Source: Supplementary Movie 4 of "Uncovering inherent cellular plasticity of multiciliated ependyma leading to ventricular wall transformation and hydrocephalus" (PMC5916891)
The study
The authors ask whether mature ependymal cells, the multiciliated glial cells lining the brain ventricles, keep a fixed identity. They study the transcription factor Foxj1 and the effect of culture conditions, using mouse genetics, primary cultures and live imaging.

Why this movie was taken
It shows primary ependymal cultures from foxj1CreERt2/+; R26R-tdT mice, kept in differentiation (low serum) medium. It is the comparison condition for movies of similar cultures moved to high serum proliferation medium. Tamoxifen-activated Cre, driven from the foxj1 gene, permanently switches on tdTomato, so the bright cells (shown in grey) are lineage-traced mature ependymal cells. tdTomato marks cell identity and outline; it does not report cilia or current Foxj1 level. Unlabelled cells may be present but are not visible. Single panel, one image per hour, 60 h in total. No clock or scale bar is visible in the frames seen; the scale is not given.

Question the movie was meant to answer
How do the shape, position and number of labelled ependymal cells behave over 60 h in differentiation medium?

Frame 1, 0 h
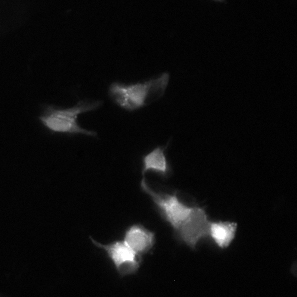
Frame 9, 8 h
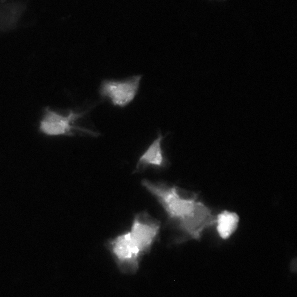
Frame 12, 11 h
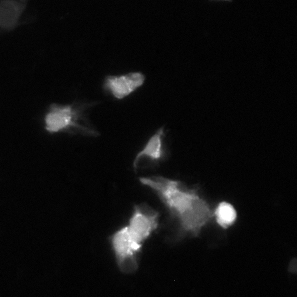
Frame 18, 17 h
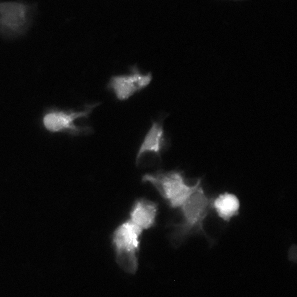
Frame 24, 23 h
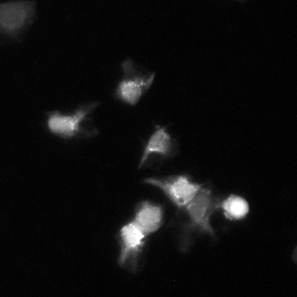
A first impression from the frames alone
Net cell displacements resemble a slow collective rotation plus translation. Seen, by rough comparison of 0 h with 60 h: after the mean shift is removed, the very bright cell moves up, the uppermost cell moves sideways toward the two-armed cell's side, the two-armed cell moves down, the lower pair moves toward the chain's side, and the triangular cell hardly moves. Nearly all residuals go the same way round, equivalent to a turn of about ten degrees. The notes describe pairwise approaches and retreats but not one shared flow. Established: confluent epithelial and glial sheets can show swirls. Inference: an unlabelled layer may be flowing in a vortex and carrying the labelled cells, which would explain both the chain approaching the two upper cells and the uppermost cell leaving later. Only seven or eight cells are available, so chance is a serious alternative.

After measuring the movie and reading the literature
Scattered ependymal cells slowly circle together
In one 60-hour movie, seven labelled brain-lining cells turned together by about 13 degrees around their common centre, and faint unlabelled material around them turned the same way by roughly half as much, so they may be partly carried by a drifting cell layer.

What could not be tested comes first. There is no second low-serum culture movie and no dye on the unlabelled cells. The claim concerns seven cells in one field.

Mature ependymal cells in low serum are the quiet control of this study, yet in Supplementary Movie 4 they shift by up to about a cell width in 60 h. Seven tracked somata share a drift of about 13 px sideways and 27 px up. What remains is a counter-clockwise turn of about 13 degrees that explains three quarters of the residual displacement; seven of seven cells moved that way round. Optical flow agrees, and about 10 degrees remain without the cell that moves most. Treating touching cells as one unit leaves five units, and the observed arrangement is the most extreme of 120. The pattern was picked after viewing, its last interval reverses, and it stalls after about 50 h.

The proposed cause, an unlabelled layer turning as a vortex, is half supported. A supplementary figure shows unlabelled nuclei filling the space between labelled cells in such cultures, and the movie at high gain shows faint texture. With a 17-px exclusion zone, texture near the cells turns 7.6 degrees the same way (bootstrap sd 3.2; nine of ten time blocks). None of nine synthetic controls with real cell glow reached this, the largest being 3.2 degrees. With looser masks glow imitates much of the effect, so this is roughly a two-standard-error result. A single field-wide vortex came out against: the grid shows almost no net turn and irregular flow.

Dish rotation is unlikely, because the two-armed cell's body did not turn with the pattern and distances changed. Mutual pulling should give no net turn if drag is equal; that is inference. The uppermost cell's late departure is not explained, since it outruns its surroundings as the turn stalls.

It does not repeat in the two other testable movies, a high-serum culture and a low-serum wholemount, neither a matched replicate.

The parts of the paper examined do not report or plot it. Swirl-like drift is well known in confluent epithelial sheets (PMC7075903); only the cell type is new. What drives the drift is untested. The practical lesson is modest: subtract local drift before reading attraction or avoidance between sparse labelled cells.

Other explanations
1. Independent wandering of seven cells that happens to look like a turn (about 20%). For: one field, post-hoc pattern, 0 of 2 repeats, last block reverses. Against: cluster permutation p 0.008; block null 0 of 1,000; local texture turns the same way.
2. Pulling between labelled cells, or labelled cells dragging their surroundings (about 13%). For: L and U close from 75 to 56 px and L's arm reaches U. Against: equal pulls along the joining line give no net torque if drag is equal (inference); without U about -10 deg remains. Unequal drag keeps it alive.
3. Dish or stage rotation (about 3%). For: stage drift may be within the translation. Against: L's body axis did not follow, distances change (L-U 75 to 56, C-B 51 to 58 px), the grid shows no rigid turn.
4. Tracking or shape-change artefact (about 4%). For: U changes shape and contributes most. Against: four settings and optical flow agree; -10 deg without U.

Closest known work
PMC7075903 (opened at passages) is the nearest: in confluent corneal epithelial sheets, persistent uncoordinated motility plus sheet elasticity gives swirl-like correlations over ten or more cell sizes. Same: correlated, swirl-like drift of a layer. Different: whole-sheet PIV, about 12 um/h, n = 5 experiments; here one field of 7 sparse labelled ependymal cells, no scale, about 13 deg in 60 h. Left as new: only the cell type and setting, once.
Not opened, search summaries only: PMC11023523, PMC7757824, PMC7314837 (vortices or swirls in monolayers); PMC4975472 (swirling mucus on airway cultures, fluid rather than cells). Searches for ependymal and astrocyte cultures returned no such report.

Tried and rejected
First tracking run had seeds offset by the sheet header and was discarded; the second lost the dim chain cell and blurred the lower pair; replaced in a check.
The tight-mask local-flow correlation (0.75) is not used: static synthetic texture with real glow gives 0.56-0.59. At the strict mask the real correlation is 0.49, static 0.08-0.18, but uniformly drifting texture 0.35, so correlation alone is weak evidence.
The first static control had texture too strong (sd 0.88 against 0.46) and understated the bias.
The vortex as explanation of U's late exit is rejected: it leaves while the turn stalls, and U moved (-22,-22) px against (-9,-15) for its surroundings.
A single field-wide vortex is rejected.

